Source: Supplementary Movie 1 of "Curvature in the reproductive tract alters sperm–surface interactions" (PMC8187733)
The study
The authors use droplet microfluidics to enclose individual bull sperm in water-based droplets surrounded by oil. The soft, curved liquid–liquid interfaces cover the range of curvatures found in the folded lining of the fallopian tube. They track how sperm swim in droplets of different radius.

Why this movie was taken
It is a side-by-side comparison of sperm in three droplet sizes. Left, a 40 µm-radius droplet; middle, 73 µm; right, 110 µm. The heading above each panel is the authors' own name for a motility category. Thawed, washed bull sperm in buffer are imaged in bright field, with no fluorescent marker; contrast was adjusted. Droplets are held still in a chamber 62 µm high, so they are flattened discs and swimming is mostly in one plane. Neighbouring droplets are also in view. Real time, about 0.07 s per frame, with a printed clock running from 0.00 to 9.80 s. Scale bars 50 µm.

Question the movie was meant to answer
How does a sperm move and orient itself relative to the droplet interface, and does this differ with droplet size?

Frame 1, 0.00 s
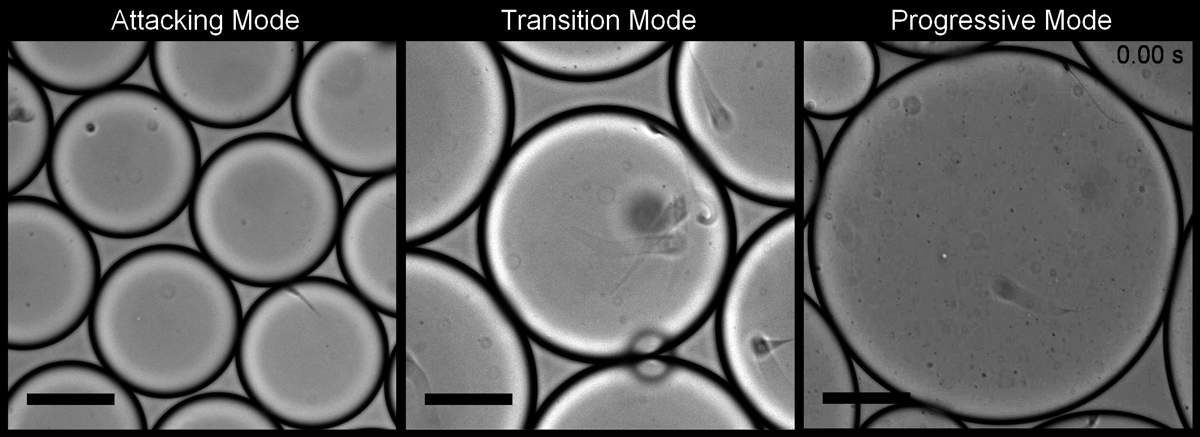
Each water droplet is a soft-walled chamber for bull sperm. A bull sperm is known to have a flat head about 9 µm long and a flagellum of roughly 55-60 µm, so the whole cell nearly spans the smallest droplet but occupies only about a third of the largest one's width. Dynein motors, fuelled by ATP, slide the axonemal microtubules against one another. This sliding becomes a bending wave that travels toward the tail tip and pushes the cell head-first. In other confined settings, sperm gather at walls and follow them through hydrodynamic forces and steric repulsion (PMC4876399). The experiment asks whether a tightly curved interface changes that behaviour, as folds of the fallopian tube might.

At the start, one sperm in each droplet already has its head at the interface. In the small droplet, a flagellum slants inward from a head largely hidden in the dark edge. In the medium and large droplets, a thin dark head sits on the upper rim with its flagellum running back near the wall. Other sperm lie away from these rims: a blurred cluster of heads and tails near one side of the medium droplet, suggesting several cells out of the focal plane, and a single blurred cell well inside the large one. One frame cannot establish swimming direction, beating or lasting attachment.

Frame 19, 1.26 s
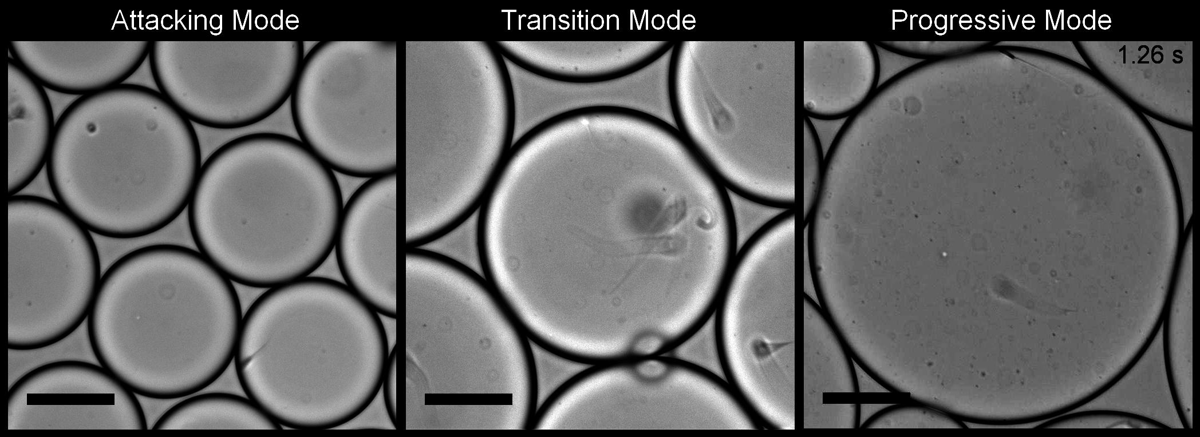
In all three droplets, one motile sperm now travels along the interface with its head at the rim and its flagellum trailing, but body angle differs. In the small droplet, the cell sweeps through roughly a fifth of the circumference, its head and front tail mostly standing 50-60° from the wall, so it pushes obliquely outward as it slides. In the medium droplet, the front of the flagellum usually lies about 25° from the rim but kicks sharply inward, as at 0.21 and 0.77 s. In the large droplet, it trails within about 15° of the rim. Probably, a stiff cell this long cannot follow a tight curve, so thrust presses its head outward, whereas gentler curvature lets it align. Bull flagella commonly beat at about 10-20 Hz, too fast for this sampling, so successive postures are snapshots of different beats.

The sperm inside the large droplet and the medium cluster stay put, probably dead or stuck after thawing. A sperm in the droplet below the large one slides around its rim in the opposite rotational sense to the three main swimmers.

By the printed clock the heads move at about 45, 36 and 26 µm/s from small to large. The authors' longer film of the same large-droplet cell spaces these same frames 0.045 s apart, not 0.07 s, which would make its speed about 40 µm/s. Speeds therefore cannot be compared safely between droplets.

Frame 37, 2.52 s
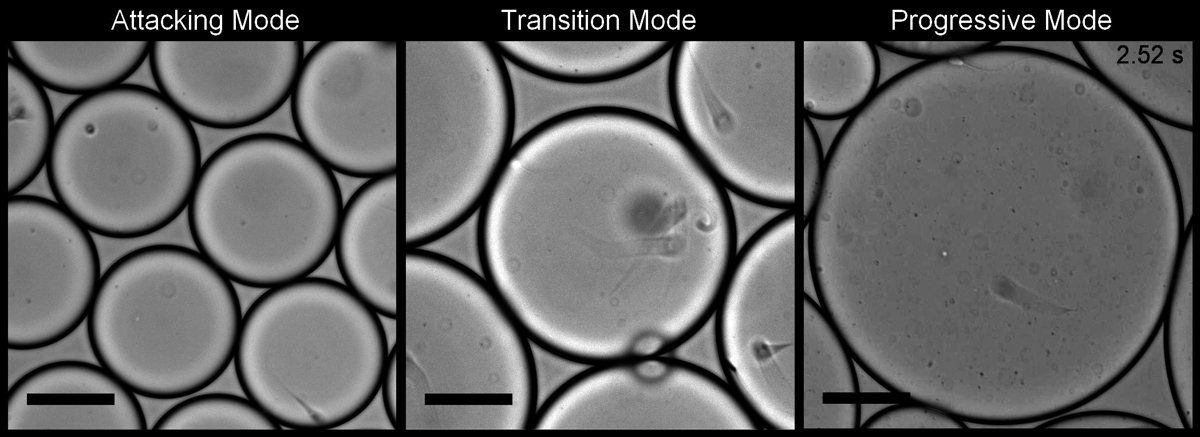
All three motile sperm keep circling without leaving the interface, so contact now persists through many successive beats. In the small droplet, the head slides about a quarter of the circumference while its angle to the wall changes from frame to frame. It points almost straight into the boundary at times and more obliquely at others, as the inward-reaching flagellum bends one way and then the other. Probably, this side-to-side thrust, unequal on the two sides, moves a head pinned by outward push along the smooth interface.

The medium-droplet sperm advances about a ninth of a turn, its head glinting on and off, which could mean that the flat head is rocking or rolling. The large-droplet sperm still trails its flagellum close to the rim and covers about a twentieth of a turn. Non-motile heads and debris stay put, so propulsion, not flow, drives this travel.

By the printed clock each cell keeps nearly the pace it had before, so continued contact with the wall has not slowed it. The difference in pace between droplets stays uninterpretable while the frame timing is uncertain.

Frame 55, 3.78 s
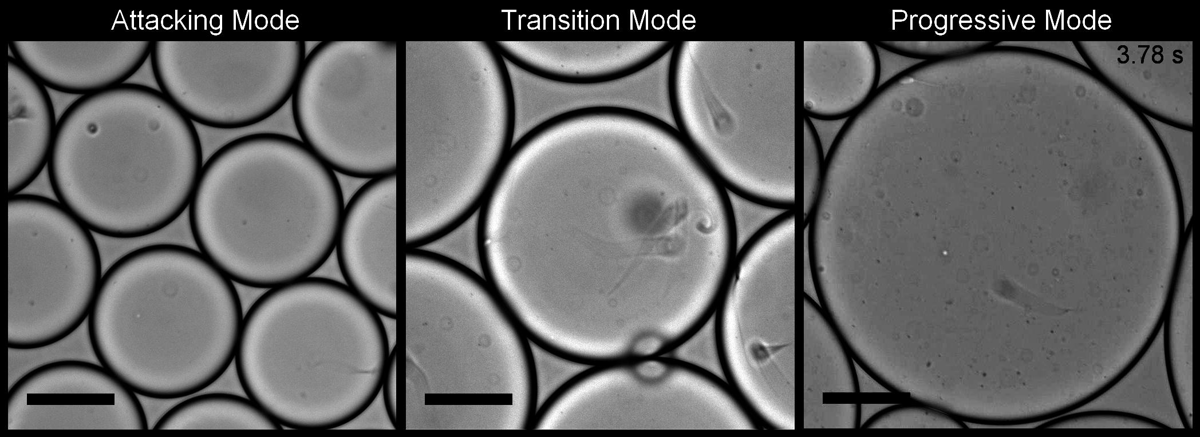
The small-droplet sperm still pushes against its wall while sliding along it, covering about a fifth of the circumference. Its posture changes almost every frame rather than drifting one way: the front of the cell lies nearly flat to the rim at 2.66 s, stands steeply inward at 3.36 s, and leans past perpendicular at 3.57 s. The head keeps contact throughout, so the flagellum probably swings the cell about this contact on each beat, with much of its thrust spent pushing outward.

The medium-droplet sperm shows both postures within about 0.2 s: its tail lies along the rim, then its head points steeply into it. The large-droplet sperm keeps trailing near the wall. Both heads flip between bright and dark, consistent with a flat head rolling or tilting.

Another sperm, beside the medium droplet, follows its own rim in the opposite rotational sense to the main swimmers. A second case like this makes an obligatory handedness for wall-following unlikely.

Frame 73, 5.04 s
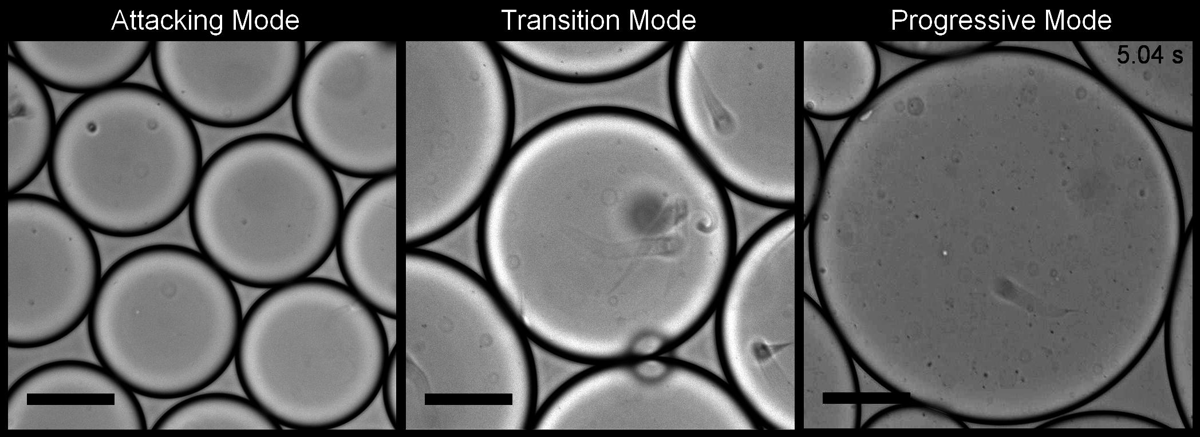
Wall-following persists in all three droplets, and the neighbour beside the medium droplet shows most clearly how it works. This sperm slides along its own rim at about 45 µm/s, close to the medium swimmer filmed with it, but in the opposite rotational sense to the three main swimmers, confirming that handedness is not fixed. Its body first lies along the boundary. Its flagellum then swings steeply inward while the head keeps contact and advances, before slanting back. The beat therefore probably pivots the cell about its head, with outward thrust maintaining contact and the tangential remainder driving the slide.

The small-droplet sperm covers just under a fifth of its circumference, its tail still reaching inward, while the medium swimmer advances about an eighth. The large-droplet sperm covers only about a twenty-third of a turn, its tail staying near the rim. Its head repeatedly switches between bright and dark, supporting rolling or rocking of the flat head, although the head's edge-on optics could exaggerate this.

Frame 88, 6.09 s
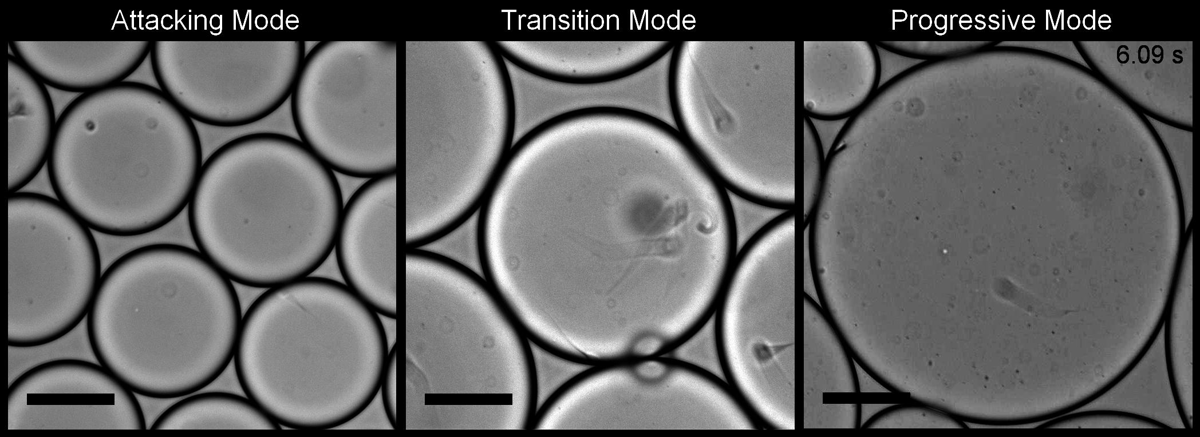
All three sperm keep their heads at the interface, and the medium-droplet swimmer shows a rapid swing of body angle superimposed on steady progress. Its front tail stands steeply inward at 5.46 and 5.88 s and lies nearly along the wall at 6.02 s, where the head shows a broad bright face. The head advances in uneven steps throughout, as expected if each beat swings it about its wall contact, yet it covers about a tenth of a turn with no distinct stop. This fits thrust repeatedly shifting between pushing outward and driving along the wall, although individual forces cannot be read from these images.

The small-droplet sperm advances about a sixth of a turn. It is steep to the wall in most frames, its tail reaching inward, but swings nearly flat to the rim at 5.32 and 5.95 s, so even here the beat briefly lays the front of the cell along the interface. The large-droplet cell stays within about 30° of its rim in nearly all frames and holds its earlier pace.

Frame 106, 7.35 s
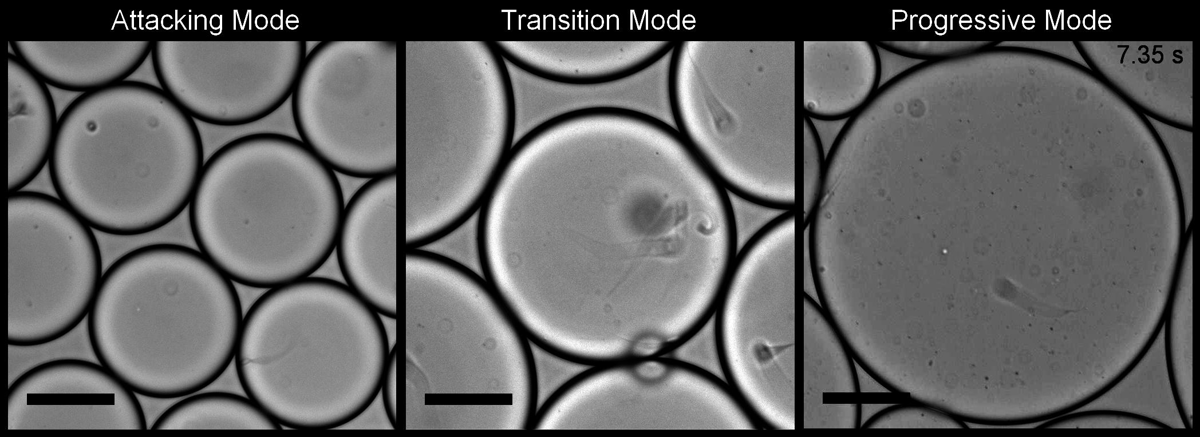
The sperm still hold their heads to the interface in all three droplets, and the smallest one shows most clearly how a cell can face the wall yet travel sideways. Its head slides about a fifth of the circumference while its flagellum mostly projects inward, sometimes fairly straight and sometimes as a curved arc. Single frames range from nearly flat to the rim at 6.79 s to perpendicular at 7.35 s. Outward thrust probably pins the head while the beat's sideways component moves it along.

The medium-droplet sperm again alternates: its tail is low along the rim at about 6.5 s and steeply inward 0.2 s later. It covers nearly an eighth of a turn and swims past the contact with the droplet below. Between about 6.8 and 7.3 s its head and front tail cross the outline of a small round body there and emerge beyond it without visibly turning back. Whether the body blocks its path is unclear, because in a chamber 62 µm high the two could lie at different depths.

The large-droplet sperm stays near its rim at its earlier pace. These postures persist as each cell moves along its wall, so one local irregularity is unlikely to cause them, though individual differences between cells remain possible.

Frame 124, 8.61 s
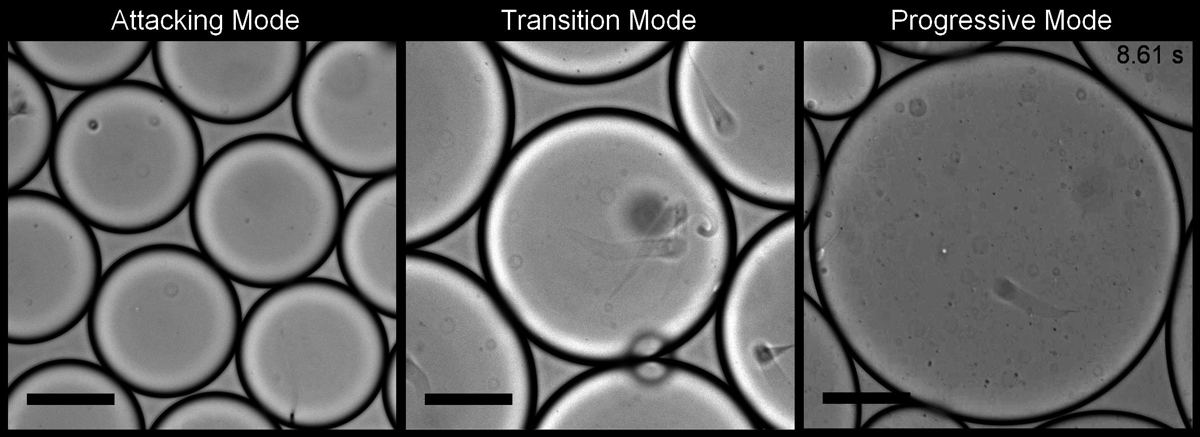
The medium-droplet sperm keeps following the wall beyond the droplet contact: its head is already past the small round bodies, and its trailing flagellum clears them within about half a second. The cell then covers only about an eleventh of a turn, noticeably less than in the interval before. A lasting effect of the contact, the altered wall shape or the cell's own beat could explain this slowing. Its tail lies low behind it at 7.84 s and slants shallowly at 8.4 s, with a steeper posture between.

This cell also gives better evidence of rolling. Its head shows a broad, bright face at 7.98 s and a thin sliver 0.2 s later, and the large-droplet head changes width as well as brightness. Edge optics alone would hardly change its outline, so the flat head is probably turning or rocking about its long axis, though the frame rate cannot give the frequency.

The small-droplet sperm slides a little under a fifth of its circumference, fastest early on, its tail mostly slanting steeply inward and lagging behind its head but leaning past perpendicular at 8.26 s. The large-droplet cell holds its pace, its head still hugging the rim.

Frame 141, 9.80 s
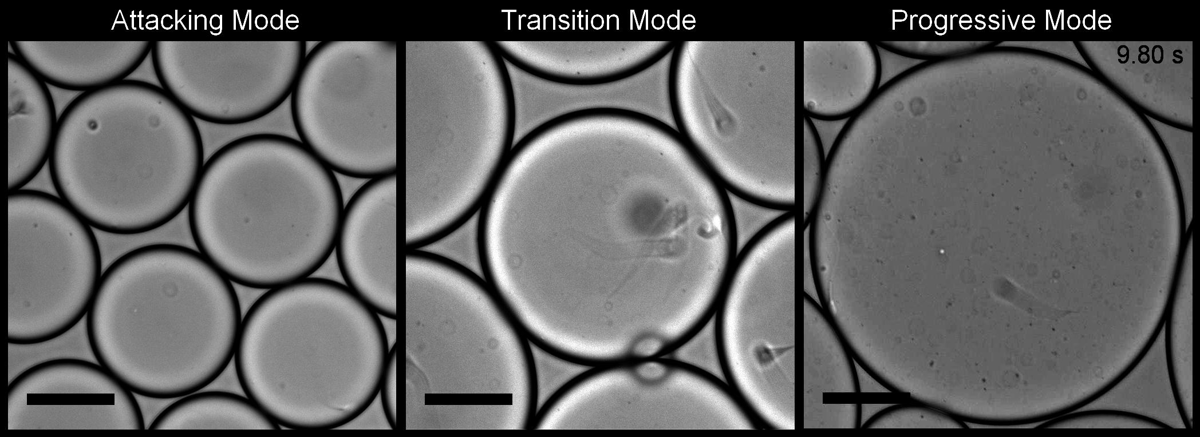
The wall-following state lasts to the end of the recording: all three heads remain at the interface, and no main swimmer is seen to turn back into the interior. The large-droplet sperm trails a gently bent flagellum beside its rim, its front about 15° from the wall, so its thrust is probably directed mostly along the wall. The medium-droplet sperm covers another twelfth of a turn. Its tail reaches obliquely inward at 9.03 s and lies closer to the rim by 9.59 s, while its head alternates between a dark sliver and a broad bright face, as expected of a turning flat head. It ends beside a stationary, curled structure, possibly a coiled sperm tail, and any collision is unresolved.

The small-droplet sperm has slowed, covering about a seventh of its circumference. Its body keeps swinging between about 30° and perpendicular to the wall, with about 60° most typical. Orientation therefore separates the three cells as an average around which each beat swings, not as a fixed posture, with one cell per size.

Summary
A bull sperm swims by dynein-driven bending of its flagellum. When it meets a curved interface, the angle between body and wall probably splits its thrust into an outward push that holds the head in place and a component along the wall that drives sliding. One swimmer per droplet kept its head at the rim for the whole recording, and none turned back into the interior. From 0 to 9.80 s on the printed clock, the small-droplet sperm made about 1.5 turns, its head and front tail typically 60° from the wall but swinging from nearly flat to past perpendicular. The medium-droplet sperm covered about five-sixths of a turn, typically 25° from the wall with repeated steep swings, and passed the droplet contact at about 6.8–7.3 s. The large-droplet sperm covered almost two-fifths of a turn, within about 30° of the rim in nearly all frames. The swings are successive beats caught at different phases, too fast to resolve at this frame rate. Sperm that were not swimming stayed in place, so flow did not carry the swimmers.

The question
The movie answers partly. It shows clearly that motile sperm keep their heads at the interface and move along it in all three sizes (0.00–9.80 s). Average orientation differs between the three cells: about 60° to the wall in the small droplet, 25° in the medium and 15° in the large, although the ranges overlap because each beat swings the body. Clear examples are 7.35 s (small, perpendicular), 6.5–6.7 s (medium, low then steep) and 9.80 s (large, nearly parallel). This fits tight curvature preventing a long, stiff cell from aligning. However, each size has one main swimmer, so differences between cells are not excluded. The category names are the authors' labels, not independent evidence. Many cells, or one cell met by several curvatures, would be needed.

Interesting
1. Circling direction is not fixed. The three main swimmers circle one way, but a neighbour beside the medium droplet (about 1.5–4.8 s) and another below the large droplet (0–2.2 s) go the other way. Entry angle may set the direction, perhaps with a bias from flagellar asymmetry. The reversal is fairly certain; the cause is a guess. Test: record the first wall contact and direction for many sperm.

2. Heads probably keep rolling or rocking at the interface. Bright and dark head views recur regularly in all three droplets, and the medium-droplet head shows a broad face at 7.98 s and a thin sliver 0.2 s later. In other work, rolling helps bull sperm follow nearby walls stably (PMC8387022). Confidence is moderate, because undersampling and edge optics interfere. Test: film above 200 frames per second and compare roll phase with body angle.

3. Whether body angle costs speed remains open. By the printed clock the small- and medium-droplet sperm move at roughly 40 µm/s and the large-droplet sperm at about 25 µm/s. But the authors' longer film of the same large-droplet cell spaces the same frames 0.045 s apart instead of 0.07 s, which would give about 39 µm/s and remove the difference. The timing conflict is certain; which clock is right, and whether the other panels share the problem, is unknown. Test: recover each recording's acquisition rate, then compare each cell's wall speed with its own free-swimming speed.

